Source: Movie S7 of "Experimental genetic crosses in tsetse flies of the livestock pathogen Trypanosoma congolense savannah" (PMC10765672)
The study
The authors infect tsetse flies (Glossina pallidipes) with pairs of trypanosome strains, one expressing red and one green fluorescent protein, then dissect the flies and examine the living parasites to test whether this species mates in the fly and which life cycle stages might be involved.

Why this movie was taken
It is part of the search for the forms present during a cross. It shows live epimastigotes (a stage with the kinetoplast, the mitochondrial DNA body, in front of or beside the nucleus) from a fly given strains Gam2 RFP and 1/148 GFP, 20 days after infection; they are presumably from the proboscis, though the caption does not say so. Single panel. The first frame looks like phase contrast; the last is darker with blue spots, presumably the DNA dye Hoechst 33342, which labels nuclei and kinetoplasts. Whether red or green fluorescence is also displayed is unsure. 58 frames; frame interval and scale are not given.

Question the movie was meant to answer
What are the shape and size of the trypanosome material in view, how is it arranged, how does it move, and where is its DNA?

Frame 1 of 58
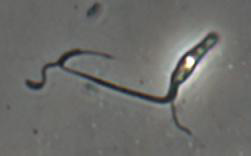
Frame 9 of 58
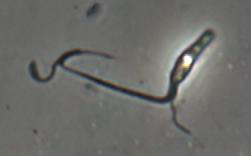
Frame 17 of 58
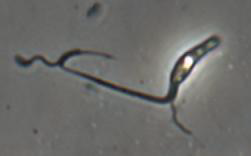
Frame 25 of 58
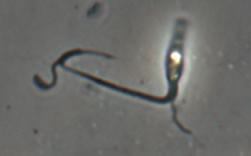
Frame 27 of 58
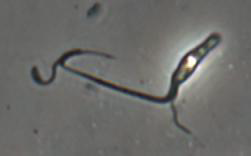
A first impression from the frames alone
The club arm may be a tiny anucleate trypanosome tethered by the far end of its flagellum. Seen: in frames 57-58 the small DNA spot lies where the club meets the thin arm, not at the club's free end. The arm beats actively, and its root stays fixed at the fork throughout. Known: the kinetoplast is linked to the flagellar base. In dividing T. brucei procyclic cells, a flagella connector can join the new flagellum's tip to the old flagellum. Inferred: the club would be a small cell posterior, the thin arm its flagellum, and the fork a tip-to-cell junction. The DNA count fits this: two nuclei and one kinetoplast in the main body plus one kinetoplast in the club equal a single 2N2K cell split wrongly. The earlier notes proposed an attached anucleate product but did not place the attachment at the flagellar tip. A tether could be left over from division or come from entanglement between cells, and the movie cannot tell these apart.

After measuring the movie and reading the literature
A tethered mini-trypanosome with no visible nucleus
In one filmed parasite, a tiny beating club with a speck of DNA but no visible nucleus is fixed to a long cell by a thin arm, and it is probably a failed small daughter held by its flagellum tip, as normal daughters of this species are.

Nothing here labels a basal body, membrane or parent strain, and the one polarity test available did not favour the claim; what follows rests on shape, motion and DNA in one cell.

A long T. congolense cell lies almost still, its swollen rear swinging, while a thin arm ending in a small club beats from a fork near its front. The first reader proposed that the club is a tiny nucleus-free cell held by the far end of its flagellum. The description holds. The arm was traced in 54 of 54 phase frames and its root hardly moves. It is as thin as a free flagellum for 31 pixels, then widens into the club. The DNA spot lies at that widening, 31-34 pixels out on a 45-47 pixel arm, though 2.6-4.1 pixels off the traced line because of compression and focus. It moves with the arm, so it is not debris. It carries about 5-6% of the signal of a nucleus-sized patch, and the club could scarcely contain one. A kinetoplast without a nucleus is the natural reading, not a proven one.

Bends recur every 18 frames and travel from club to fork. With the base at the club this is base-to-tip beating, not the usual trypanosome mode, so alone it would suit a flagellum rooted at the fork. T. brucei's tethered new flagellum does, however, also beat this way.

The arrangement is largely known. The source paper calls it putative asymmetric division, or a long-short interaction, and draws no conclusion. Fig. 7 shows five similar pairs, but in 0 of 5 does the short cell lack a nucleus. The nearest paper showed that T. congolense daughters stay on the mother through flagellar contact, while the mother may begin another flagellum. That could explain the elbow fibre, and it undermines the tidy "one 2N2K cell" count: another kinetoplast may be hidden, and the second body nucleus is weak in the dye-only frames.

What is left as new is the missing nucleus, in one cell. Zoids were recorded at 1.3% in T. simiae proboscides, where the authors said none had been noticed in T. congolense; I found no later report. The best reading is a zoid from a mis-partitioned division, still tethered at its flagellar tip; the cause is untested. It did not repeat in five other movies, of which only one shows the DNA dye. Basal-body and membrane labelling, and a count of nucleus-free short partners in Hoechst-stained samples, would settle it.

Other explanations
1. Arm is a branch or flagellum of the big cell rooted at the fork, club a terminal swelling (about 18%). For: club-to-fork waves would be ordinary tip-to-base. Against: the DNA spot is at the club, far from the fork, no DNA at the fork, and Fig. 7 supplies a matching daughter layout.
2. Ordinary short daughter with an undetected nucleus (about 12%). For: club out of focus in some frames, dye-only frames crushed to black, 5 of 5 Fig. 7 daughters nucleated. Against: spot about 5-6% of a nuclear patch in two display types; club barely the size of one nucleus.
3. Entanglement or glue with another cell or fragment (about 15%). For: the source text mentions cells joined by debris (Fig. 6 caption); the authors allow a long-short interaction. Against: junction fixed for 54 frames. Parental colour would test it; not displayed in this movie.
4. Sexual product or gamete (under 5%): no nucleus, so not a gamete.
Caveat on the beat: frame-sampling alias could reverse the apparent direction (about 10%). Frame interval unknown; the arm stays sharp while body flips smear inside single frames, which argues for slow, well-sampled motion.

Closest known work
Nearest: PMC5957336 (opened): T. congolense mother cells divide asymmetrically; the daughter stays on the mother's mid-region by flagellar contact, and the mother starts another flagellum meanwhile. Same geometry; differs in nucleated daughters and attached proventricular cells in vitro.
PMC10337175 (opened): T. simiae zoids (1K0N), 19 cells or 1.3%, in proboscis, perhaps from 2K1N cells with an extremely anterior kinetoplast; says zoids had not been noticed in T. congolense. Differs in species and fixed cells; no flagellar-tip tether in the passages read.
PMC3384477 (opened): very long epimastigotes with very short daughters (Fig. 8 H, I) in T. congolense proboscis; no zoids in the passages read.
PMC1857822 (opened): T. brucei new flagellum, tip connected to the old one, beats in both directions.
PMC4159584 (opened): procyclic flagella connector holds the new tip through furrowing.
PMC9826329 (opened): groove protein genes present in T. congolense, but no canonical groove in its bloodstream form.
Left as new: the apparent absence of a nucleus in a still tethered, live T. congolense daughter, in one cell.

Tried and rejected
Wave direction as a decisive test of polarity: bends clearly run club to fork, which taken alone leans against the claim, but both directions occur in trypanosomes, so it does not decide. Lag-based wave measurement: the synthetic control at a far position wrapped by a period, so I used the phase slope and kymograph instead. Dye intensity as ploidy or nucleus count: rejected, since dye-only frames are motion-smeared and black-crushed and overlays contain the refractile body. Exact spot position: limited by compression blocks, and frames 55/56 have no phase image. Spot as fixed debris: rejected, it moves with the arm. Absolute size and speed: no scale or frame interval. First reader's 2N2K balance: not accepted as evidence because a third flagellum-like fibre is present.

